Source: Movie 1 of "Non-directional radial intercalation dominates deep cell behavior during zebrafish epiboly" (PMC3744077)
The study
The authors track blastomere nuclei in 3D in living zebrafish embryos from sphere stage to 50% epiboly, and use image analysis to detect intercalations (a cell moving in between two neighbours) and classify their direction.

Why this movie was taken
It is the overview of detected events in wild type (A–C) and MZspg mutants lacking the transcription factor Pou5f1 (D–F). Lateral views, animal pole at top, of an 18 µm thick sheet through the embryo. Grey: nuclei (NLS-tomato, which leaves the nucleus during mitosis). Crosses: tracked nuclei. Cyan: cell boundaries calculated from nuclear positions, not a membrane stain. Filled cells: intercalation into a more exterior level (green), a more interior level (red) or within a level (blue). Each column seems to repeat one embryo with all classes (top), green and blue (middle), or red and blue (bottom); this row layout is inferred from the frames. Confocal stacks about every 1.05 min; clock 0 to 125 min. Scale bar 100 µm.

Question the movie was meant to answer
Where, when and in which directions do cells intercalate, and how do the two genotypes compare?

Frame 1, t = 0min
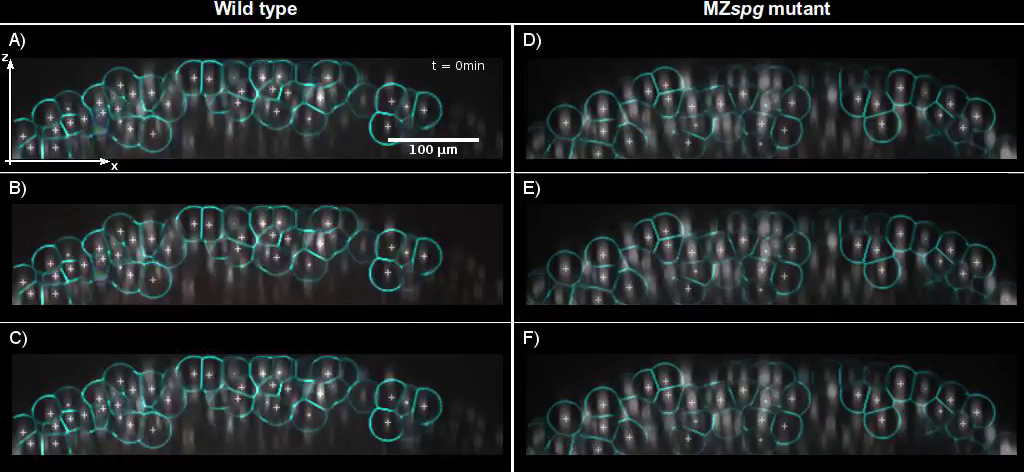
This is the zebrafish blastoderm at about sphere stage, a mound of blastomeres on a large yolk cell. An epithelial enveloping layer covers loosely packed deep cells, with the yolk syncytial layer beneath. In other work on normal epiboly, the yolk domes upward and deep cells intercalate radially, so the blastoderm thins and spreads over the yolk. Cells need dynamic, E-cadherin-based adhesion to exchange neighbours while staying cohesive. Pou5f1 helps control early zygotic transcription, and MZspg embryos, which lack both maternal and zygotic supplies, are known to have delayed epiboly and altered E-cadherin trafficking. The experiment asks whether their cells still change levels, and in which directions.

At the start, both genotypes form a curved cap with tracked nuclei stacked about two or three deep, so neither is visibly thinned in the part sampled. No cell is yet marked as intercalating, so this is the baseline before detected events, not evidence that cells are still. The outlines are inferred from nuclear positions, so their rounded free edges don't report real cell shape or adhesion. Gaps probably hold untracked cells, some perhaps in mitosis with dispersed NLS-tomato, and the sheet doesn't clearly show the yolk boundary.

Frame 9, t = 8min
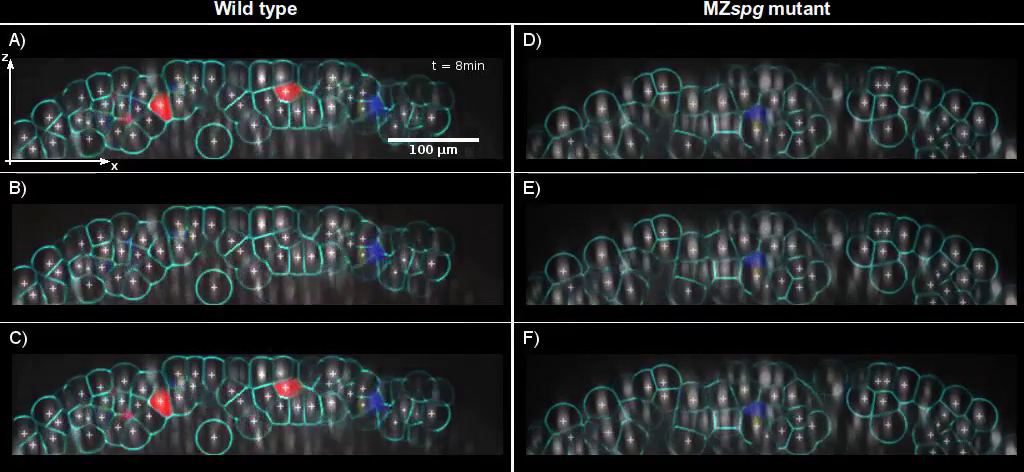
Wild-type deep cells are already exchanging neighbours, and the first moves marked in this sheet are not the outward ones expected of simple thinning. One cell on the flank is scored moving inward by 1 min, a neighbour by 3 min, and a third just beneath the outermost cells near the animal pole by 4 min. A few others insert within their own level. No outward insertion is evident in either embryo. Cells probably squeeze between loosely adherent neighbours as they make and release cadherin contacts, so this early traffic looks more like local mixing than directed thinning, and the cap stays multilayered.

The MZspg embryo shows one clear insertion, within a level, so its cells can still rearrange, but so few events can't establish a genotype difference. In both embryos, closely spaced tracked nuclei appear, including a wild-type row beneath the third inward-moving cell. They are probably recent daughters refilling with NLS-tomato, though nuclei entering the sheet could also explain them. Division may itself push neighbours apart.

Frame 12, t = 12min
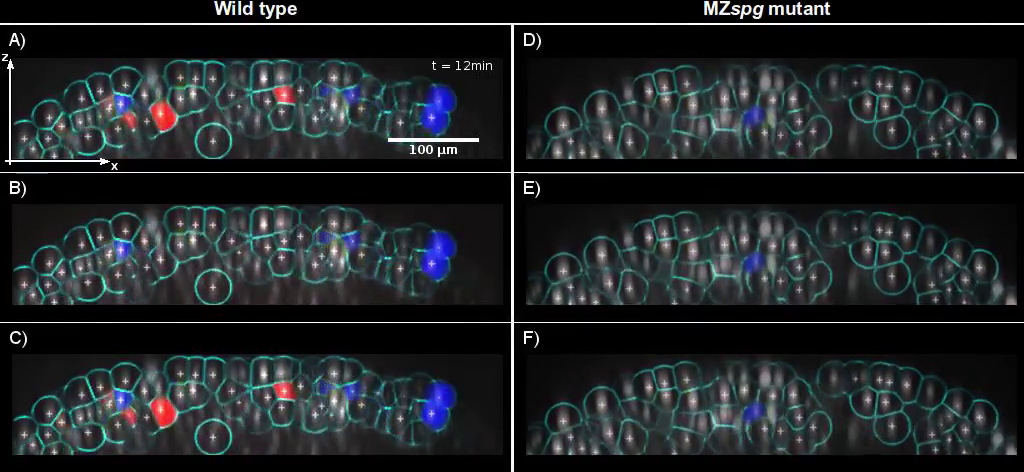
Wild-type deep cells are now exchanging neighbours mostly within their own level, which mixes the blastoderm sideways without obviously thinning it. A cell at the flank edge is scored at 9 min and the one just beneath it by 11 min. Another appears on the opposite flank by 11 min, and two flank a spot just beneath the outermost cells by 12 min. The three inward-moving cells remain marked, and the largest sinks roughly 10 µm deeper, so that insertion looks like real displacement. Still no cell inserts outward. Local protrusions and cadherin turnover could drive these swaps without directional cues, though the edge pair may be less secure because neighbours there are untracked.

The MZspg embryo gains no new event; its single within-level cell stays marked and barely shifts. That could hint at slower exchange, but the sample is small.

The close-packed wild-type row breaks up by 9 min, too abruptly for ordinary migration, so nuclei leaving the sheet or lost tracks probably contribute, weakening the daughter-cell reading.

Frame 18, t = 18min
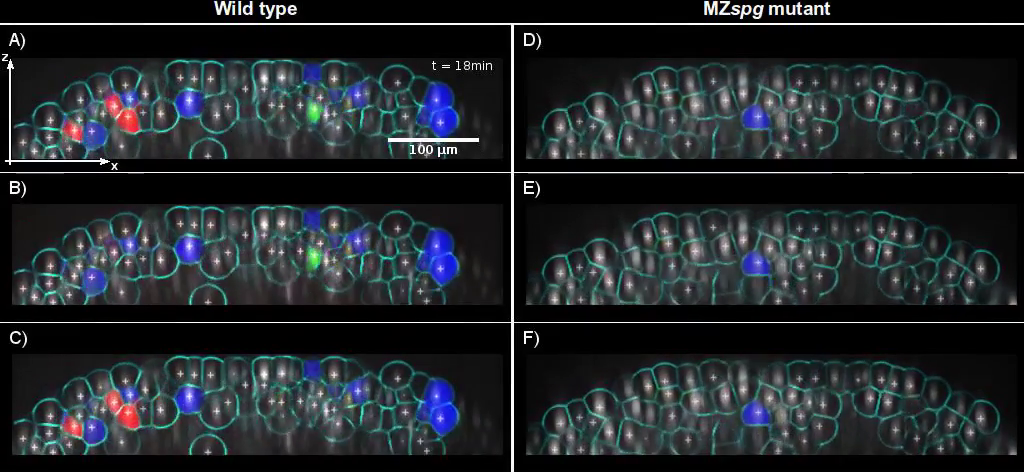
Wild-type deep cells now exchange neighbours in all three directions, including the first clear outward insertion: a deep cell near the animal pole is scored at 17 min. Two flank cells are scored inward at 13 min. By 18 min, within-level insertions mark a deep flank cell, a cell beneath the outermost row and one in that row. This still looks like mixing: the cap stays multilayered and one outward move doesn't establish directed thinning. Cells probably slip into gaps opened by neighbours' protrusions, contact turnover or division.

The earlier large inward-moving cell hardly sinks further, suggesting its displacement was brief. Its mark ends at 18 min, with two close nuclei there; division is possible, as is a change in tracking.

The MZspg embryo still has only its one within-level cell, so the difference in activity widens in this sheet. Its outermost row becomes continuous over the animal pole as tracked nuclei fill the gap, probably after mitosis or newly tracked, so the earlier gap needn't mean missing cells.

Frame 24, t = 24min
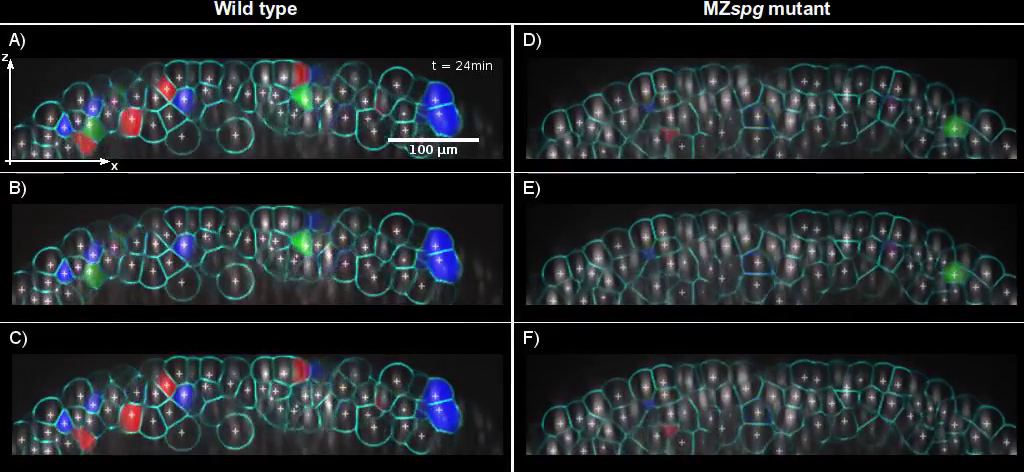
Wild-type deep cells are now moving both ways between levels, in places side by side. The outward-inserting cell near the animal pole rises about 15 µm, mostly by 21 min, and wedges beneath the outermost row, so this is real radial displacement. On the flank, one cell is clearly scored outward by 24 min just above an inward-moving cell that sinks. Two more inward moves are scored, one in the outermost row at 20 min and one beneath it at 22 min, although neither visibly descends yet. Such opposing traffic would largely cancel, which fits the still multilayered cap. A cell leaving a level probably opens space for its neighbour, though independent protrusive movements could look the same.

The MZspg embryo gains its first level-changing cells at 22 min: one inward deep on a flank, one outward on the other. Loss of Pou5f1 therefore doesn't abolish radial exchange. Events remain sparser than in wild type, but the earlier impression of a mutant restricted to within-level movement no longer holds.

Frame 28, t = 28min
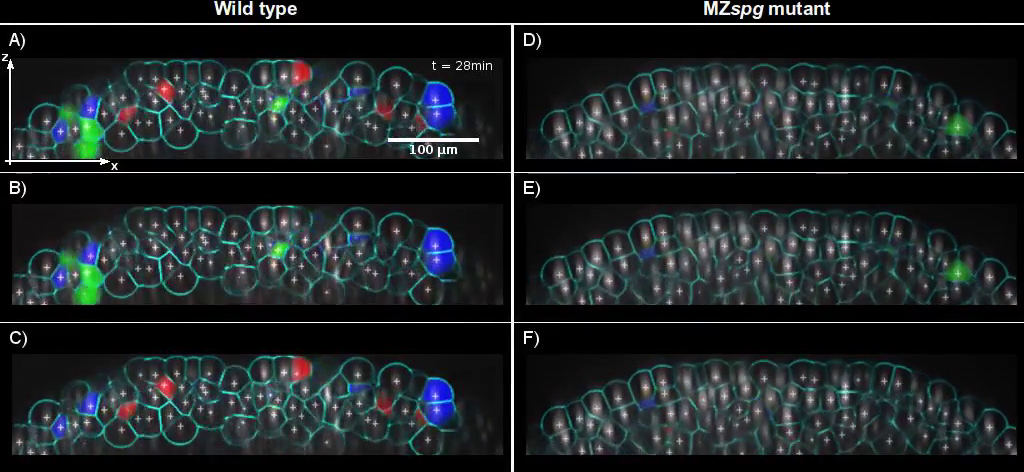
Wild-type deep cells now move outward in small neighbouring groups, with inward moves alongside. Beneath the cell that had risen near the animal pole, a second is scored outward at 25 min and climbs about 15 µm, mostly by 27 min. It may be following the first into space that cell left, though two independent moves would look alike. On the flank, cells below and just above the earlier outward cell are also scored outward by 28 min, but that cell itself barely rises. A new inward cell on the opposite flank keeps traffic two-way, and the cap stays multilayered.

One flank cell scored inward fails to descend; it narrows as another tracked cell appears beneath it, suggesting local crowding or perhaps division. Closely spaced nuclei nearby are probably daughters, so proliferation may be reshuffling contacts.

The MZspg embryo loses its inward mark by about 28 min, but one small cell just beneath the outer row on a shoulder, scored within its level from 24 min, keeps its mark. Its outward cell hardly rises, so outward displacement there remains less convincing than in wild type.

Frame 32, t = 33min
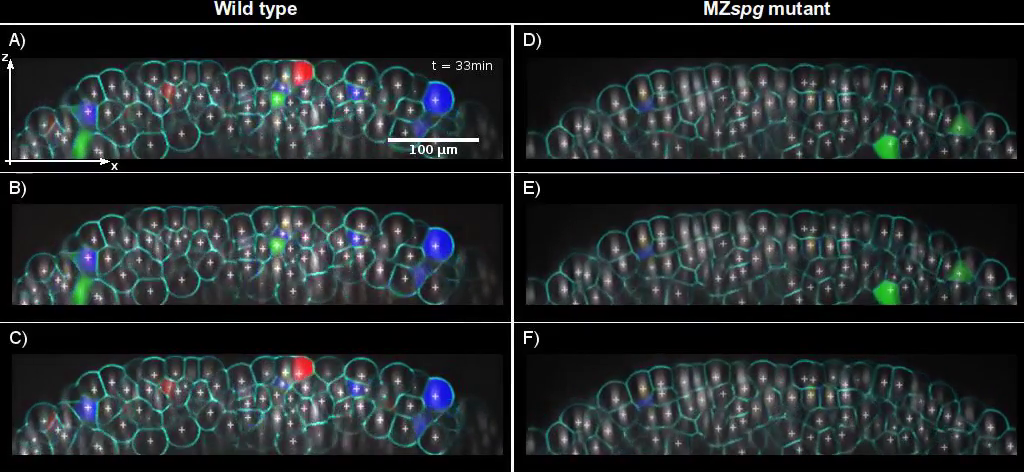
Wild-type deep cells shift back toward within-level exchange as the burst of outward moves on the flank subsides. Two of the three outward marks there end, one by 30 min and one by 32 min. Near the animal pole, the following cell climbs only about 5 µm more, so its quick rise has slowed, probably because it meets the packed outer cells. A within-level insertion appears at 30 min deep on the opposite flank, and a weaker one just above the climbing cell by 33 min. Inward marks fade on both flanks. The inward-scored outermost cell still hasn't descended after 13 min, so that score may reflect neighbours changing around it.

Newly outlined cells fill the outermost row at the wild-type shoulder by 30 min, perhaps as NLS-tomato returns after mitosis; nuclei entering the sheet or newly tracked would look alike. The cap doesn't visibly thin.

The MZspg embryo gains a deep outward-scored cell at 32 min, which hasn't yet risen. Its cells thus still attempt radial exchange, though rarely in this sheet.

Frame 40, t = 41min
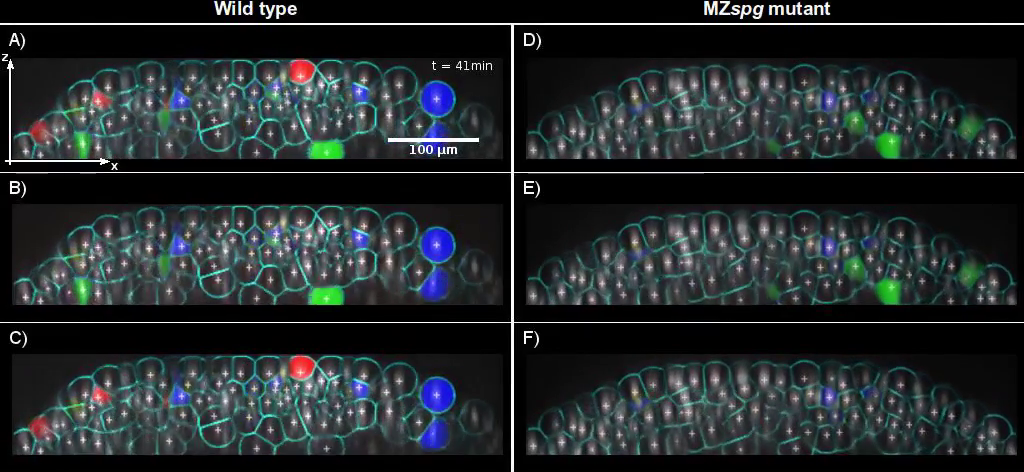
Wild-type deep cells keep exchanging neighbours in every direction, in short bursts. Near the animal pole a deep cell inserts within its level at 34 min and another, higher in the same column, by 36 min. Both marks end by 41 min, so such contacts probably rearrange within minutes. On the flank, an outward move at 37 min begins directly beneath a within-level one, while two nearby cells are scored inward by 37 and 40 min. A cell at the cap's base is scored outward at 41 min. The outermost inward-scored cell still hasn't descended after 21 min, strengthening the view that its neighbours changed around it.

From 36 min, a persistent cluster of close-packed nuclei appears beneath the outer row, probably recent daughters, though new tracking could contribute. The cap remains multilayered.

The MZspg embryo becomes more active, mostly on one side: within-level insertions at 36 and 40 min, and two outward ones by 40 min, narrowing the apparent genotype gap. The nucleus of its deep outward-scored cell has risen only about 5 µm in 9 min, so it is moving outward slowly at best.

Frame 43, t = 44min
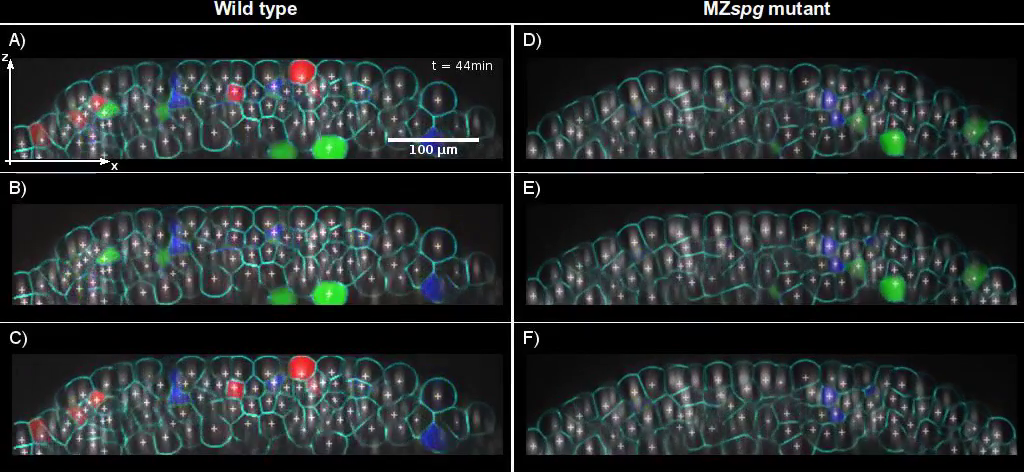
Wild-type deep cells turn back toward exchange between levels, still in both directions. One cell is scored inward at 43 min just beneath the outermost inward-scored cell, and another under the outer row at 44 min. On the flank, inward and outward moves begin almost side by side at 44 min, while the earlier outward mark lower down ends by 43 min. At the cap's base, a second cell is scored outward beside the first, which has risen only a few µm. Two within-level marks end on the opposite side, one after about 12 min and one at the flank edge after more than 30, so some cells hold an inserted position far longer than others. Close-packed nuclei on the flank are probably recent daughters, whose crowding could force some exchanges. The outermost cell remains in place, and the cap stays multilayered.

The MZspg embryo adds one within-level insertion at 42 min, directly beneath an earlier one and beside an outward-scored cell. Its activity thus stays local, perhaps because one rearrangement changes its neighbours' contacts. Its deep outward-scored cell creeps up another 4 µm or so, so radial progress is real but slow.

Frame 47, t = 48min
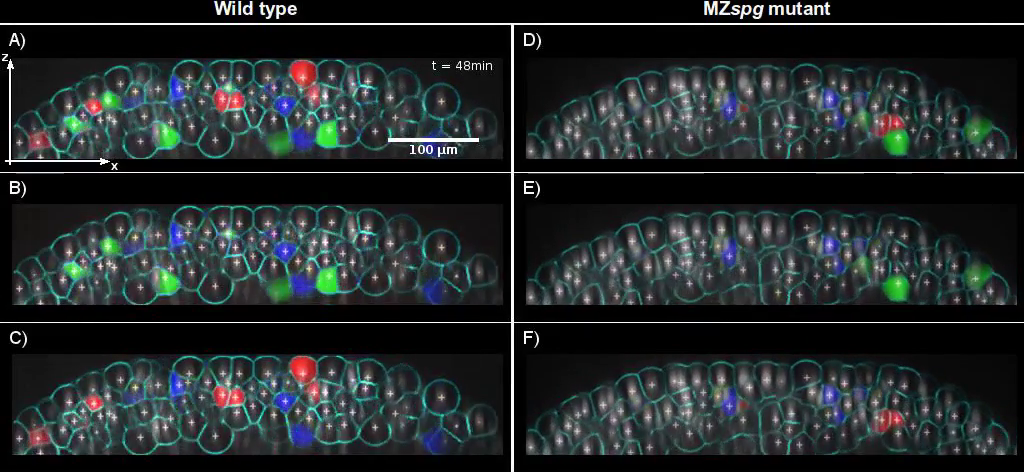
Wild-type deep cells continue two-way exchange, now with clear outward displacement on the flank and at the cap's base. The flank cell scored outward at 44 min climbs about 10 µm past its inward-scored neighbour, and another is scored outward lower down at 46 min. The first basal cell, marked since 41 min, rises roughly 15 µm and narrows, about half of it by 46 min, while the second rises only about 5 µm; a within-level insertion appears between them, so released space may be shared. Near the animal pole, the single inward cell becomes an adjoining inward pair at 46 min, perhaps by division, although a neighbour may have joined it. A deep outward cell appears at 47 min. The outermost inward-scored cell stays put, and the cap remains multilayered.

The MZspg embryo gains an inward pair at 45 min directly above its deep outward cell, whose nucleus has crept up only about 9 µm in 16 min; neighbours pressing down on it may be slowing it. A within-level insertion on the opposite side at 47 min shows activity is no longer confined to one side.

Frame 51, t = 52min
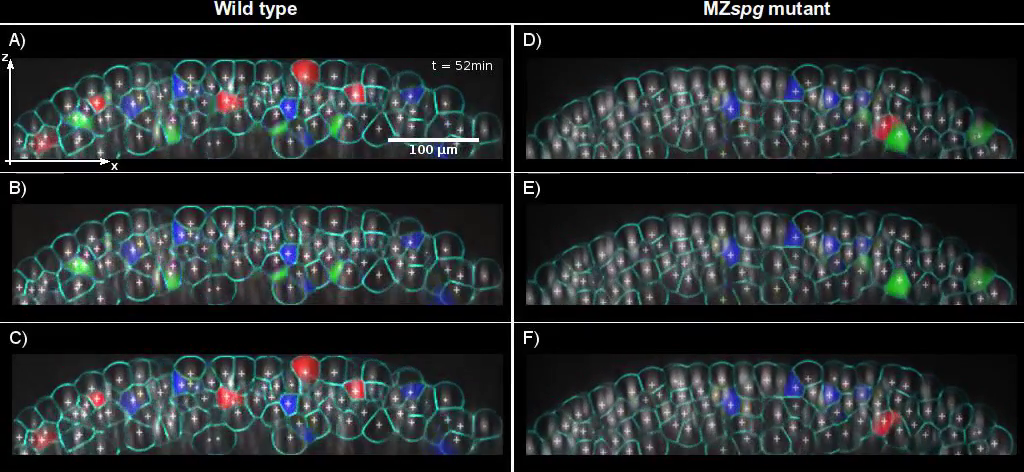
Wild-type deep cells keep exchanging neighbours both ways while newly tracked cells fill the cap's base, so these moves don't yet thin the tissue. The first basal outward cell climbs nearly 10 µm more as it narrows, so it has risen 25–30 µm since 41 min, more than a cell's width and the clearest level change so far. Across from it, an unmarked cell appears by 51 min between the other outward cell and a within-level one, and both become slivers. These cells are probably being squeezed by incoming neighbours, though their outlines would shrink as soon as any new nucleus is tracked. Two close nuclei in a large basal cell at 52 min suggest a division. Near the animal pole the inward pair is down to one marked cell by 51 min, so it was at best brief. A new inward cell and a within-level one appear under the outer row at 52 min, while the outermost inward-scored cell stays put.

In the MZspg embryo, the inward pair also becomes one cell, now wedged beside the deep outward cell, which has risen about 12 µm in 20 min. That is real displacement, but several times slower than the wild-type basal cell. A new within-level insertion near the animal pole at 52 min spreads activity further.

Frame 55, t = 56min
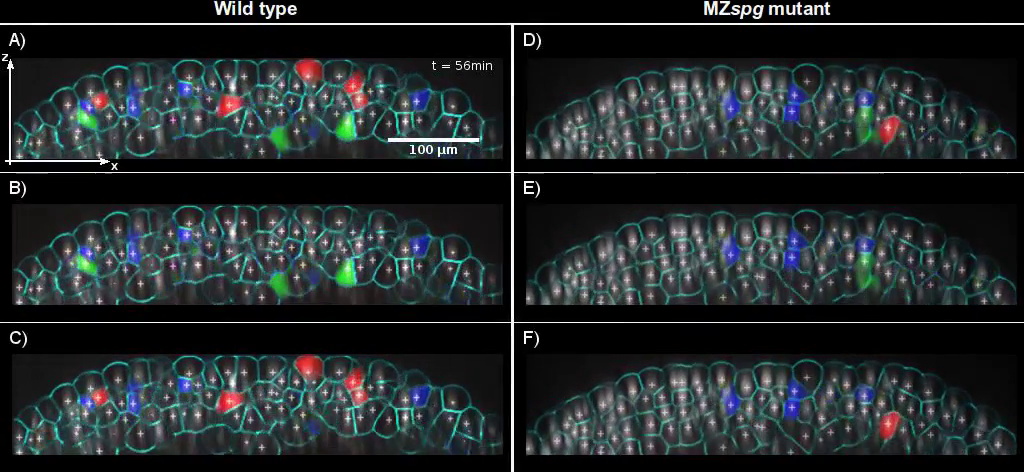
Wild-type deep cells keep exchanging neighbours both ways, while division or new tracking keeps redrawing their contacts. On the shoulder beside the still-stationary outermost inward-scored cell, one inward cell becomes an adjoining pair by 55 min, probably two daughters, though a neighbour may have joined it. Near the animal pole another inward cell sinks perhaps 5 µm. At the base, an outward sliver is replaced by a broader outward cell from 54 min, and its partner widens by 56 min; neither rises clearly, so the earlier squeezing was at least partly transient. The suggested basal division isn't confirmed, since its two close nuclei are lost as a pair within about two minutes. The cap stays multilayered.

In the MZspg embryo, the deep outward cell's mark ends at 55 min after its slow rise of about 12 µm, while the inward cell beside it persists. The flank's outward cell, marked since 22 min, loses its mark at 53 min having drifted about 30 µm toward the margin beneath the outer row, which looks more like spreading of the flank than a change of level. An outward cell becomes prominent near the deep one and a second within-level cell appears beneath one near the animal pole, so exchange continues.

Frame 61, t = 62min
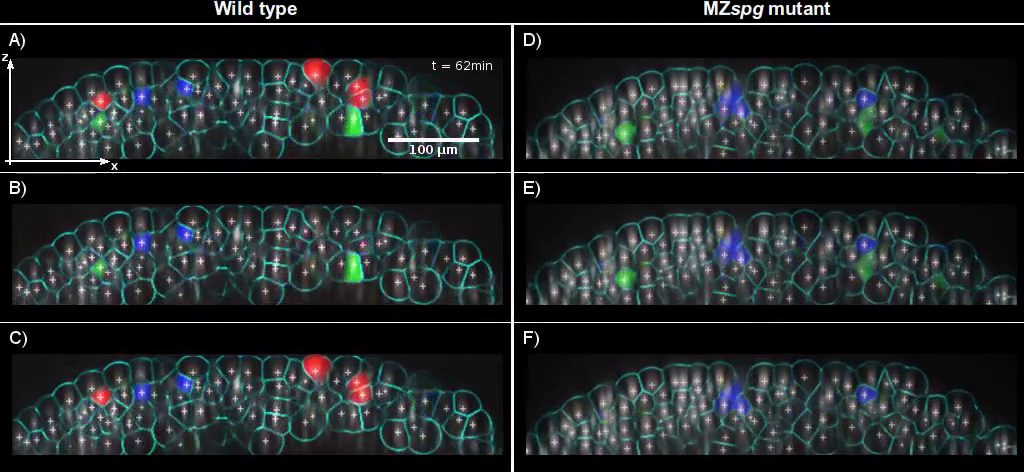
Wild-type deep cells keep trading places in opposing directions, most clearly on the shoulder, where the outward cell that had climbed from the cap's base rises several µm more, perhaps 5–10, and narrows, ending directly beneath the inward-scored pair. That pair persists but sinks little, so the cells seem to share a crowded column without having passed one another. Protrusive climbing or squeezing by neighbours could each explain the narrowing. Elsewhere turnover is quick: the inward mark near the animal pole ends by 57 min and the central basal outward mark by 61 min, while an outward cell appears beneath the flank's inward cell by 60 min. The outermost inward-scored cell stays put. Newly outlined basal cells suggest tracking or entry into the sheet, not thinning.

In the MZspg embryo, the inward mark ends by 58 min. A deep flank cell is scored outward at 59 min without rising, while within-level activity shifts to an adjoining pair by 62 min. Outward events are therefore no rarer than in wild type at this moment in this sheet, but fast outward displacement still is.

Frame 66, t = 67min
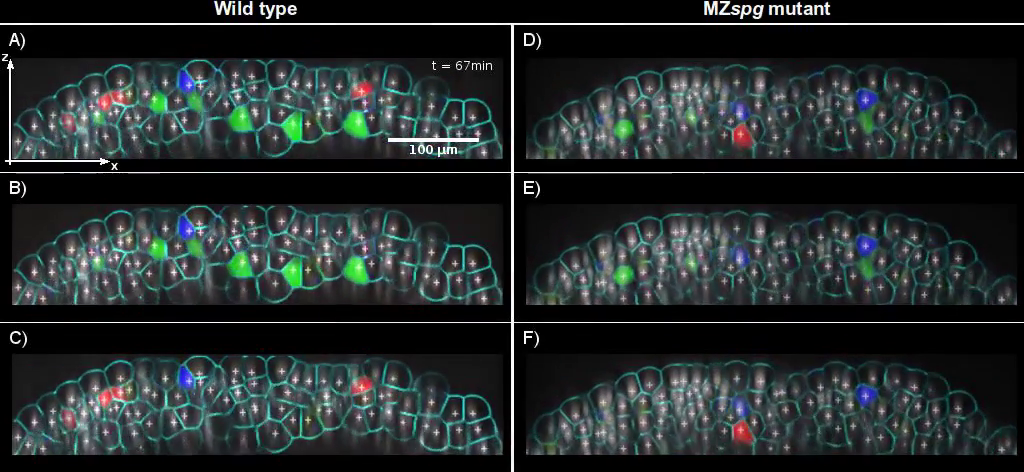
Wild-type deep cells now favour outward insertion, with the most outward-scored cells so far. One begins on the flank at 63 min, beside a within-level cell whose mark ends by 64 min. Two deep cells beneath the animal-pole region and a fainter one higher up follow at 66 min. None has climbed clearly yet, so thinning isn't shown; their near-synchrony could reflect shared loosening of contacts or updated tracking. Inward exchange persists: a flank cell becomes an adjoining pair at 64 min. The shoulder's outward cell broadens without rising further, so its narrowing was transient squeezing, and the inward pair above drops to one marked cell by 67 min. The outermost inward-scored cell becomes a sliver at 65 min and loses its mark by 66 min without having descended; division or a tracking change is likely.

In the MZspg embryo, a cell beneath the within-level pair is scored inward at 64 min but sinks only a few µm at most. The pair is reduced to one by 67 min. Exchange continues, with little radial progress.

